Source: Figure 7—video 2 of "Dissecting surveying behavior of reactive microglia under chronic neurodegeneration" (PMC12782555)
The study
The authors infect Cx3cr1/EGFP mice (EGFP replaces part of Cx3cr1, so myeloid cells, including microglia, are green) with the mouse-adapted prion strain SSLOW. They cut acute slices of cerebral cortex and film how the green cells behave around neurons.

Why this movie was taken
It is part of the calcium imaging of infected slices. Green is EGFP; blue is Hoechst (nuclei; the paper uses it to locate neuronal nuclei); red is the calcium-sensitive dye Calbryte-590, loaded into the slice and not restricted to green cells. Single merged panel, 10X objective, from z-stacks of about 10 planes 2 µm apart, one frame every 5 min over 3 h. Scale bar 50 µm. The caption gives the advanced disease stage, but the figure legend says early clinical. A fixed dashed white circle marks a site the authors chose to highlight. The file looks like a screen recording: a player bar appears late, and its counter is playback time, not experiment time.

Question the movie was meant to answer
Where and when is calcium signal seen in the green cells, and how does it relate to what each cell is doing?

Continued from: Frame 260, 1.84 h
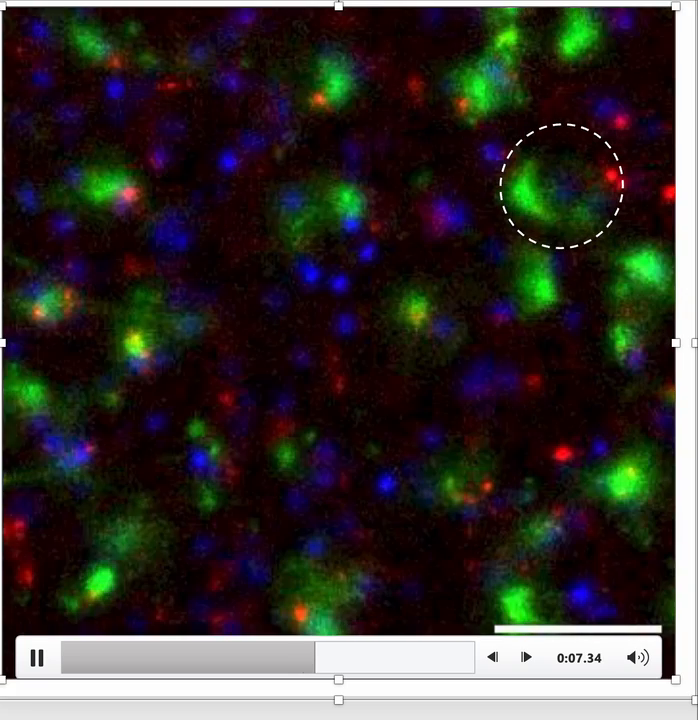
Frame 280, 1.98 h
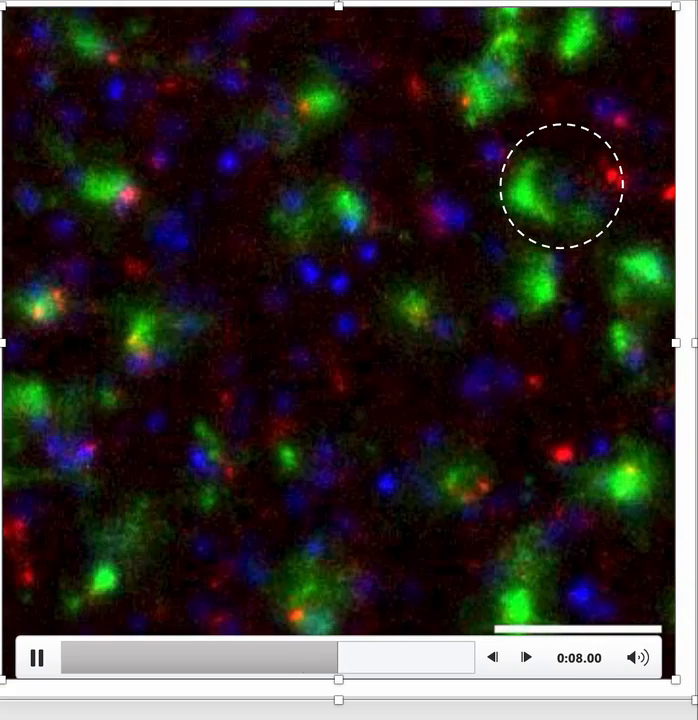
The microglia keep making short moves and shifting contacts over these two playback steps, about 10 minutes. Near the top of the field, the earlier glider, which had held this spot for about 70 minutes with its Calbryte-590 spot steadily on one face, sets off back toward the pair of nuclei it had left. The spot moves about 5 µm and now leads again, having trailed on the way out. In the second step, dim EGFP spreads past it, probably a thin protrusion, so the signal ends between body and extension. The spot thus keeps its face while the direction of travel reverses. Calcium could help organise this advance, but carried dye would look similar.

The mid-left traveller's former partner concentrates its EGFP away from its spot, and its Calbryte overlap weakens, as does that of the central field cell. The slight strengthening I noted was therefore not sustained. The bottom-left cell's pole spot also fades by nearly half.

The lower-right diffuse cell gathers around its spot, further favouring ownership of that signal. Below it, dim EGFP stretches down to a bright cell, so two microglia probably touch or overlap, without a clear new spot. The central migrator stays nearly stopped, its spot bright. At the circled site, partial wrapping holds without closing, and its weak arm spot is faint.

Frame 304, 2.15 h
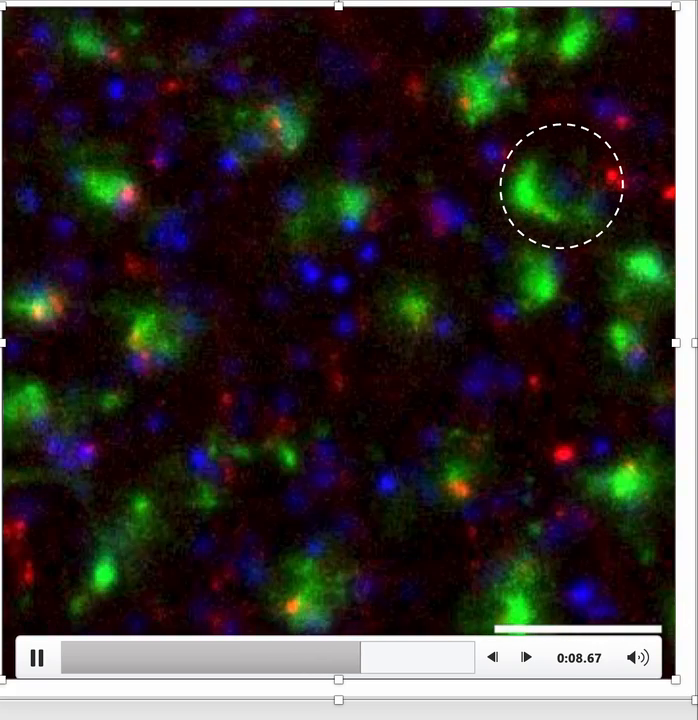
The former glider continues its return toward the nuclei near the top of the field, now moving by front-first reshaping. In the first of these two playback steps (about 10 minutes in all), it stretches over a broad dim fan of EGFP while its bright rear stays back. In the second, the rear draws in and the body shifts alongside the spot. Its Calbryte-590 spot moves about 6 µm, then 4 to 5 µm, staying between the body and the fan, and ends within about 4 µm of where it sat at 0.63 h, so this cell has shuttled out and back. Calcium there could coordinate protrusion with contraction, but the steady signal also fits cargo.

The lower-right diffuse cell's Calbryte arc and bright spot condense into one spot that shifts about 6 µm with the EGFP, strengthening the view that it belongs to this cell.

Below centre, a thin EGFP bridge links two small cells in the second step, and the bottom-left cell's diffuse neighbour condenses into an arm, neither with a clear spot. The upper-middle cell uncovers part of the compact nucleus beneath its body while keeping its extension toward the second one.

At the circled site, EGFP forms a more continuous arc beneath the faint nucleus: wrapping advances without closing, and the weak Calbryte spot in the lower arm brightens again.

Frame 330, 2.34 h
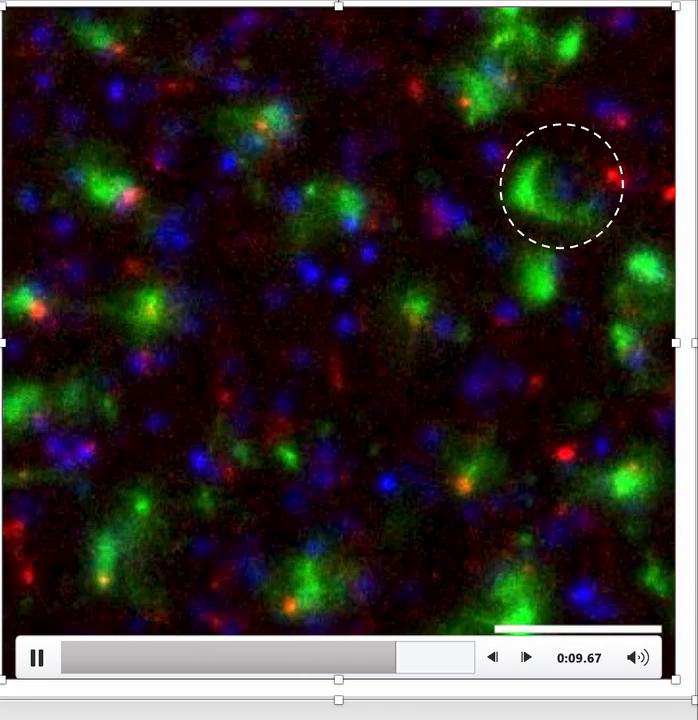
The microglia make short moves and draw in their edges over these three playback steps, about 15 minutes. The clearest rising Calbryte-590 signal is at the bottom-left: as EGFP withdraws upward from the lower end, a spot reappears at the pole where one had faded out over the preceding half hour, faintly in the first step, then clearly for the next two. Rise, loss and return at one pole make a changing calcium signal more likely than fixed dye, though a tip moving in and out of focus could look similar.

Mid-left, a spread cell rounds up and leaves a Calbryte-positive nucleus. Its spot shifts about 8 µm with the body, mostly in the second step, while the nucleus keeps its signal. At the left edge, the traveller's own spots move onto the second bright spot, which has not shifted since the start, and merge with it. This strengthens the idea of a separate stationary target.

The former glider advances about 4 µm, its spot still between body and fan, and the upper-middle cell holds its extension beside the second nucleus without a clear spot. The circled crescent smooths and curves along the nucleus, still open, with only the weak spot in its lower arm.

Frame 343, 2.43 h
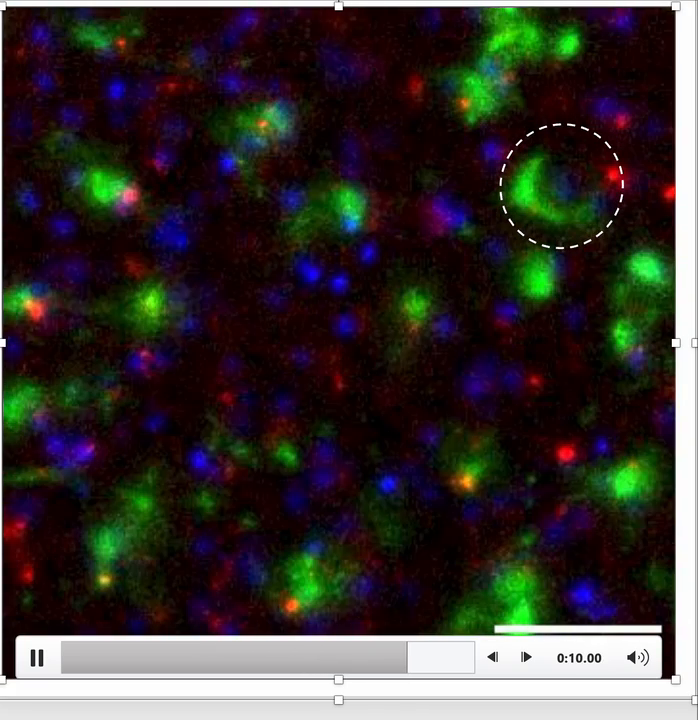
The microglia mainly draw in their edges over this single playback step, about 5 minutes, with almost no net travel. The upper-middle cell covers more of the compact nucleus beneath its body and keeps its extension toward the second nucleus, so it touches two targets at once, without a clear Calbryte-590 spot. The cell at the upper-left corner dims and pulls back from its spot, which stays nearly in place. That spot has moved with this cell through earlier reshaping, so it probably sits in a part now too faint to see.

The bottom-left arm retracts farther and its tip spot persists at the withdrawn end, almost unchanged in strength. A signal steady for several steps fits a calcium elevation lasting minutes, or dye left in a thin tail. The lower-right diffuse cell gathers toward its spot, which overlaps EGFP more, so the cell is condensing where its signal sits.

The former glider pauses, its spot still bright. At the circled site, the crescent thins and sharpens beneath the nucleus but stays open, with its weak Calbryte spot still in the lower arm.

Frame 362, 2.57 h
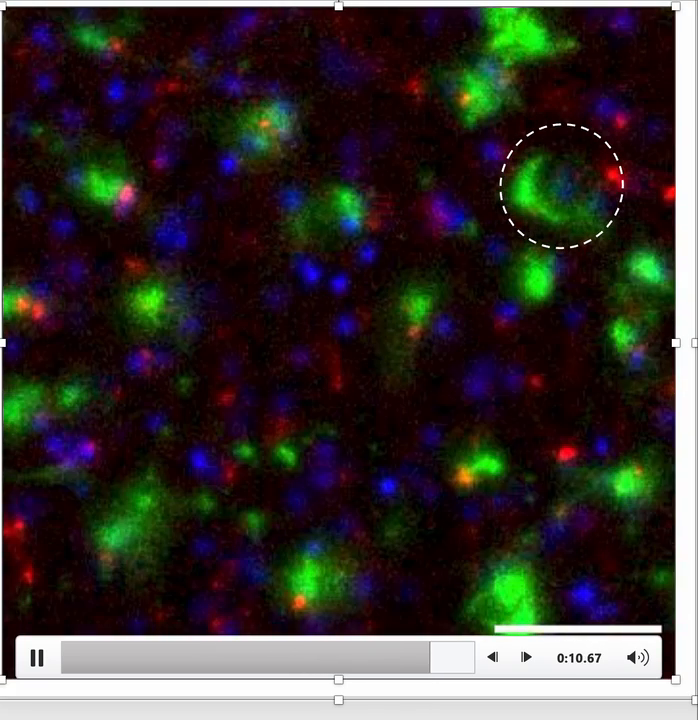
The microglia mostly condense and reshape rather than travel over these two playback steps, about 10 minutes. The lower-right diffuse cell gathers into a streak in the first step and a bright, compact lobe in the second. Its Calbryte-590 spot barely moves and stays bright beside the lobe, so this signal outlasts a marked change in shape.

The bottom-left arm broadens as its lower tip withdraws, and the tip spot weakens to about half in the first step and is faint by the second. This fits a calcium rise lasting perhaps 20 minutes, the second at this pole, although the tip may have left focus. In the central field cell, a spot sharpens where the body meets a dim EGFP extension, possibly rising local calcium.

At the left edge, the merged spot resolves into two again: one remains where the stationary spot has always been, and the other emerges about 5 µm farther along the cell's path. The traveller has probably carried its own spot across a separate target. At the circled site, EGFP thickens along the crescent's lower arm, still open, and the weak Calbryte spot there is hard to detect.

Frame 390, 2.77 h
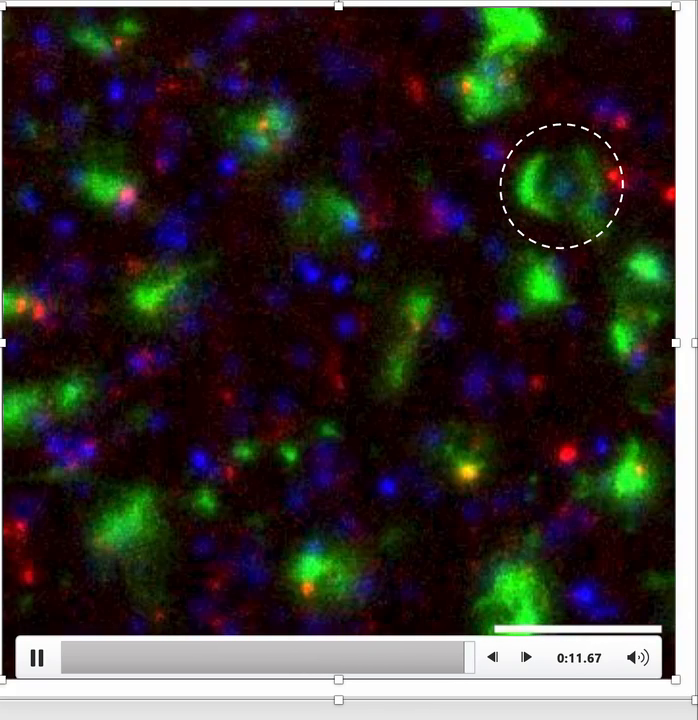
The circled-site microglia seems to come closest to closing its wrap over these three playback steps, about 15 minutes. EGFP strengthens on the far side of the faint nucleus while the crescent's lower arm thins, leaving a broken ring. The cell may have redistributed its processes around the target, but the far rim rises from EGFP beside the second, smaller nucleus, so it may equally be another microglia sharing the target. The bright Calbryte-590 spot beyond this rim was already present, so the new overlap is no evidence of a calcium rise.

The central field cell fills its dim extension with EGFP, mostly in the second step, forming a lobe about 20 µm from the body. Its spot blurs into the body in the first step and re-forms at the neck by the third, suggesting fluctuating calcium or a change in depth.

The lower-right cell loses its bright lobe in the first step, by retraction or leaving focus, yet its spot persists, again uncoupled from shape and consistent with retained dye or a sustained local signal. Mid-left, a rounded cell sends out a process in the third step without a clear new spot.

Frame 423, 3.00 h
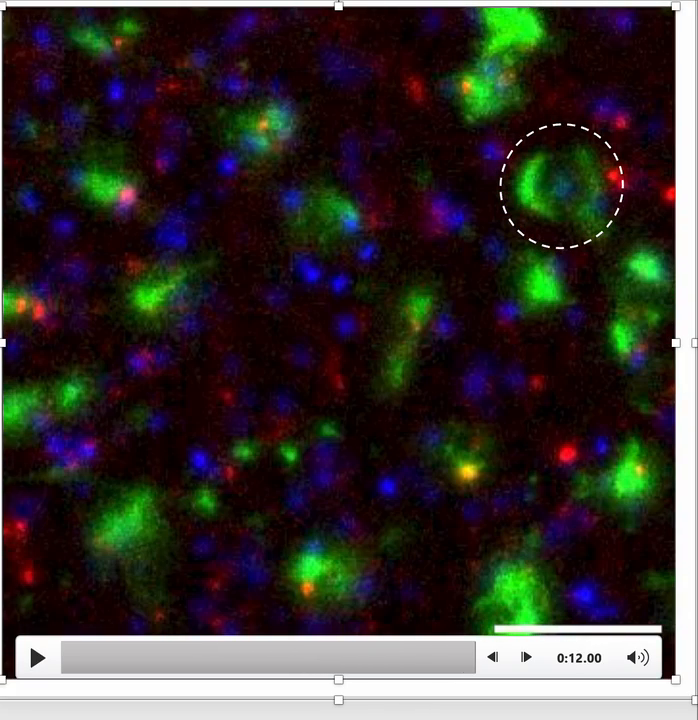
The microglia show no further change. Every EGFP outline, Calbryte-590 spot and nucleus matches the previous view down to the grain, and the player has reached its end at 0:12.00, so this is the held last time point, not a pause in the slice. The steady spots here are no evidence of sustained calcium.

The circled site therefore ends with its target in a broken ring, whose far rim may belong to a second cell. Partial wrapping advanced and retreated over the movie with only a weak, flickering Calbryte spot in the crescent's lower arm, though transients lasting seconds would be missed. Elsewhere, the cells that travelled farthest all carried a bright spot, leading in some and trailing in others, usually with little change as speed or shape changed. That fits either sustained local calcium or dye in organelles or cargo. Spots that faded and returned, most clearly at the bottom-left cell's pole, remain the better candidates for real calcium changes.

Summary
Reactive microglia in prion-infected cortex remain motile, using extension, rear retraction and changing contacts to survey nuclei and one another, while most surrounding nuclei keep their arrangement. The labels to 0.24 h show a held first time point, so later intervals come from playback steps of about 5 minutes.

By 0.44–0.63 h, cells glide, detach and round up. One central microglia meets a neighbour at 0.85 h, stretches away by 0.99 h, runs at roughly 3–5 µm per minute around 1.29 h, and nearly stops by 1.72 h, about 100 µm from its start. The earlier glider leaves its nucleus by 0.85 h, waits about 70 minutes, and returns from 1.98 h. The upper-middle cell stays beside one nucleus and, from 1.56 h, extends toward a second.

The circled microglia enters by 0.63 h, alternately extends and withdraws, forms a crescent by 1.56 h, and ends with EGFP on both sides of the faint nucleus in a broken ring. A second nucleus lies beneath the far rim, so two cells may share the target. The 3.00 h view is a held last time point.

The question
The movie answers partly. It locates Calbryte-590 signal: small, off-centre spots in or against some EGFP cells. The cells that travel farthest all carry a bright one, as do a few that stay put. Spots lead some moves, trail others, and often persist as speed or shape changes (1.41, 1.72 and 2.57 h). In related slices, the same laboratory read such long-lasting signal in mobile microglia as sustained calcium bursts, absent from young mice (PMC13365027); this movie alone cannot exclude retained dye or cargo. Better candidates for changing calcium are the bottom-left pole, bright by 1.56 h, nearly lost by 2.15 h and bright again by 2.34 h, and the glider's spot, which halves on stopping (0.63 h) and recovers on departure (0.85 h). The circled cell's diffuse signal falls as it approaches; from 1.41 h a weak spot flickers in its lower arm. Five-minute sampling misses brief transients, and merged z-stacks leave ownership uncertain.

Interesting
1. Wrapping is reversible. The circled crescent advances and retreats before becoming a broken ring, which could mean repeated probing, or stalled engulfment. In fixed prion-infected brain, most enveloped neurons are only partly encircled and lack apoptotic markers (PMC11601909). I am confident of the fluctuation, not of the target's identity or that one cell forms both rims. Test with neuronal and membrane labels, sparse microglial labelling and high-resolution 3D imaging.

2. One spot keeps its face while travel reverses. The earlier glider's spot leads at 0.44 h, trails at 0.85 h and leads again from 1.98 h, always on the side toward the nuclei it left and revisited. It may mark a persistent organelle or cargo, or calcium signalling polarised toward a target. The reversal is clear; its cause is not. Test with microglia-restricted GCaMP, a lysosomal marker and second-scale imaging, with calcium chelation to test function.

3. The central microglia runs soon after touching a neighbour. Contact could trigger repulsion or release, or the timing could be chance or slice injury. The neighbour already carried its weaker Calbryte spot, which brightened on contact and remained after separation. One event gives low confidence. Test by tracking many contacts against matched non-contacting cells in infected and control slices, then blocking purinergic signalling.

